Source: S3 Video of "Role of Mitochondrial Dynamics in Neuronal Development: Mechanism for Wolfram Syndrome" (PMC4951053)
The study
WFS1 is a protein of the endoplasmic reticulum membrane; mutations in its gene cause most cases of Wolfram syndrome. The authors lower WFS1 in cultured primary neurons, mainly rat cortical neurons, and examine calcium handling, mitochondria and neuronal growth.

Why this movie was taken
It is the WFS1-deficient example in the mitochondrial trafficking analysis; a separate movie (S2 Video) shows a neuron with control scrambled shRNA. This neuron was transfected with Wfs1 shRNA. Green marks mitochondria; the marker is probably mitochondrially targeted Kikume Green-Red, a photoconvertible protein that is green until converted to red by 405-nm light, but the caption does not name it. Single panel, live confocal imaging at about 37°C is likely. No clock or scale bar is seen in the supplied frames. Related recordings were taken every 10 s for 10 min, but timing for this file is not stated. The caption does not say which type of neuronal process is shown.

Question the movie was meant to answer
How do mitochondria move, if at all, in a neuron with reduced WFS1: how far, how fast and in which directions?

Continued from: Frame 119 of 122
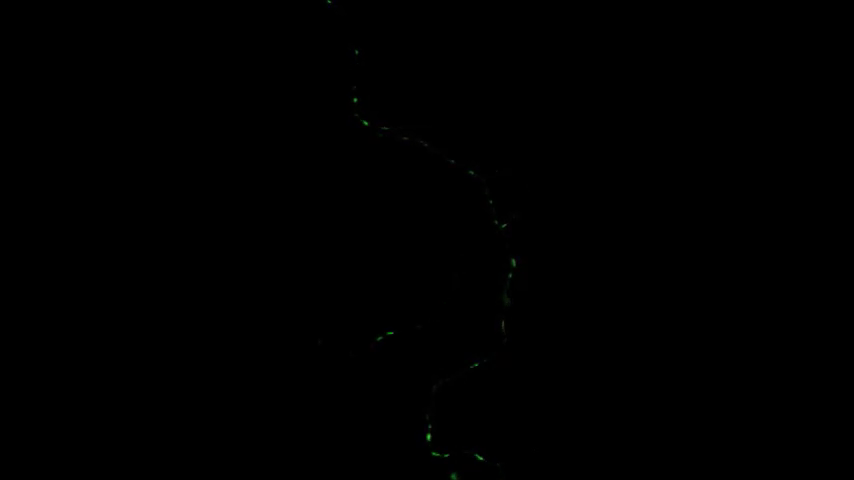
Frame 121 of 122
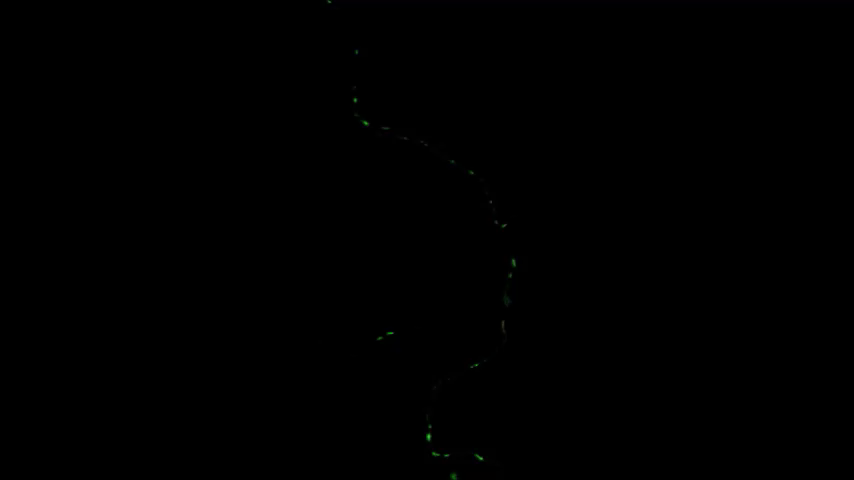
The Wfs1-shRNA culture shows no new movement here, but this says nothing about its transport. Frame 121 appears to repeat the image of frame 119 after a compression refresh: every clear mitochondrion sits in the same place, even though many had shifted in the image before, and the control movie ends with the same kind of repeat. The runner on the crossing neurite has therefore been seen next to the resting mitochondrion at only one time point, and whether it stops there is unknown.

The refresh does help in one way. Several faint spots, including one below the first-bend rod and some along the crossing neurite, vanish or nearly vanish, so they were probably stale traces left by passing organelles, and their loss is not departure. The brighter resting mitochondrion beside the runner remains, so it is real.

Overall, WFS1-depleted neurites keep most mitochondria docked yet support short, reversible steps and occasional long runs both ways. Any deficit must be judged on many neurons against controls.

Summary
Mitochondria in this Wfs1-shRNA culture behave as a mostly anchored population with a small mobile fraction. In other work, kinesin and dynein haul mitochondria both ways along microtubules, while anchors such as syntaphilin hold others still. Each image is held for two frames and the last is repeated, leaving 60 images. This fits the related schedule of one every 10 s for 10 min, so one step between images is probably 10 s.

The large rods of the middle file and the rod before the last bend kept nearly the same places throughout, though two sets of mid-process neighbours crept together by close to a rod length. Until about frame 89, most motion was short and often reversible, with overlaps or exchanges past the last bend (frames 10–13 and 71–81), and one small mitochondrion stepped in from a side neurite to the first bend (frames 5–25). Then traffic rose. A mitochondrion arrived by that side neurite in frame 89, and one of two bodies that set out from the first bend made a long run (frames 93–101). Two others crossed the main process one after the other, in frames 93 and 107, along a separate neurite. These late runs cover new ground in successive images, so compression alone cannot explain the rise.

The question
Partly answered. Mitochondria still move in WFS1-deficient neurites, but most rest or shift by only about their own length. The main-process run covered about 12 lengths of the first-bend rod at two to four per image. The two crossing runners each covered about 20, the first in six image steps (91–103) and the second in nine (101–119), with top steps of five or so. Without a scale bar these remain relative. Movement goes both ways on the main process, and the two crossing runners went the same way; without the soma or tip neither direction can be called outward or homeward.

The control movie shows frequent fast runs throughout. By an automatic count of brief appearances, adjusted roughly for brightness, it had about two and a half times as many events per length of process as this neuron up to frame 91, but no more than this one afterwards. That fits reduced traffic for most of the recording, but single neurons with different mitochondrial density cannot establish a WFS1 effect. In control cortical axons elsewhere about a quarter of mitochondria are motile [PMC4930613], so a mostly resting file is not abnormal in itself.

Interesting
1. Two runners on the crossing neurite took the same route, shortened their step over the same stretch and resumed. The first then merged its signal with a mitochondrion resting there since frame 1, and the second came to lie beside it. A bend or microtubule switch could cause the slow stretch; a synapse, ER contact or calcium hotspot could capture them at the end. Confidence is fairly high for the shared route and slow stretch, low for capture, because the second arrival was seen at one time point. Longer imaging with synaptic, ER and calcium markers would test this.

2. Moving mitochondria repeatedly met docked ones, then parted (frames 10–13, 71–81, 97–103 and 107–111). Passing or brief fusion could explain this; in fly axons both moving and stationary mitochondria regularly fuse and divide [PMC4705540]. WFS1-deficient neurons have fewer ER–mitochondria contacts [PMC11271478], a speculative influence. The encounters are fairly certain; fusion is not. Photoconverting one partner would reveal content exchange, and Drp1 inhibition would test fission.

3. The first-bend rod lost its long extension just after a mitochondrion arrived from the side neurite, and two bodies then moved on. The arrival may have passed through while motors freed the extension, or even helped dislodge it. Confidence is moderate for the arrival joining the main process and low for any causal link or fission. Photoconverting mitochondria on the side neurite and imaging faster would test this.

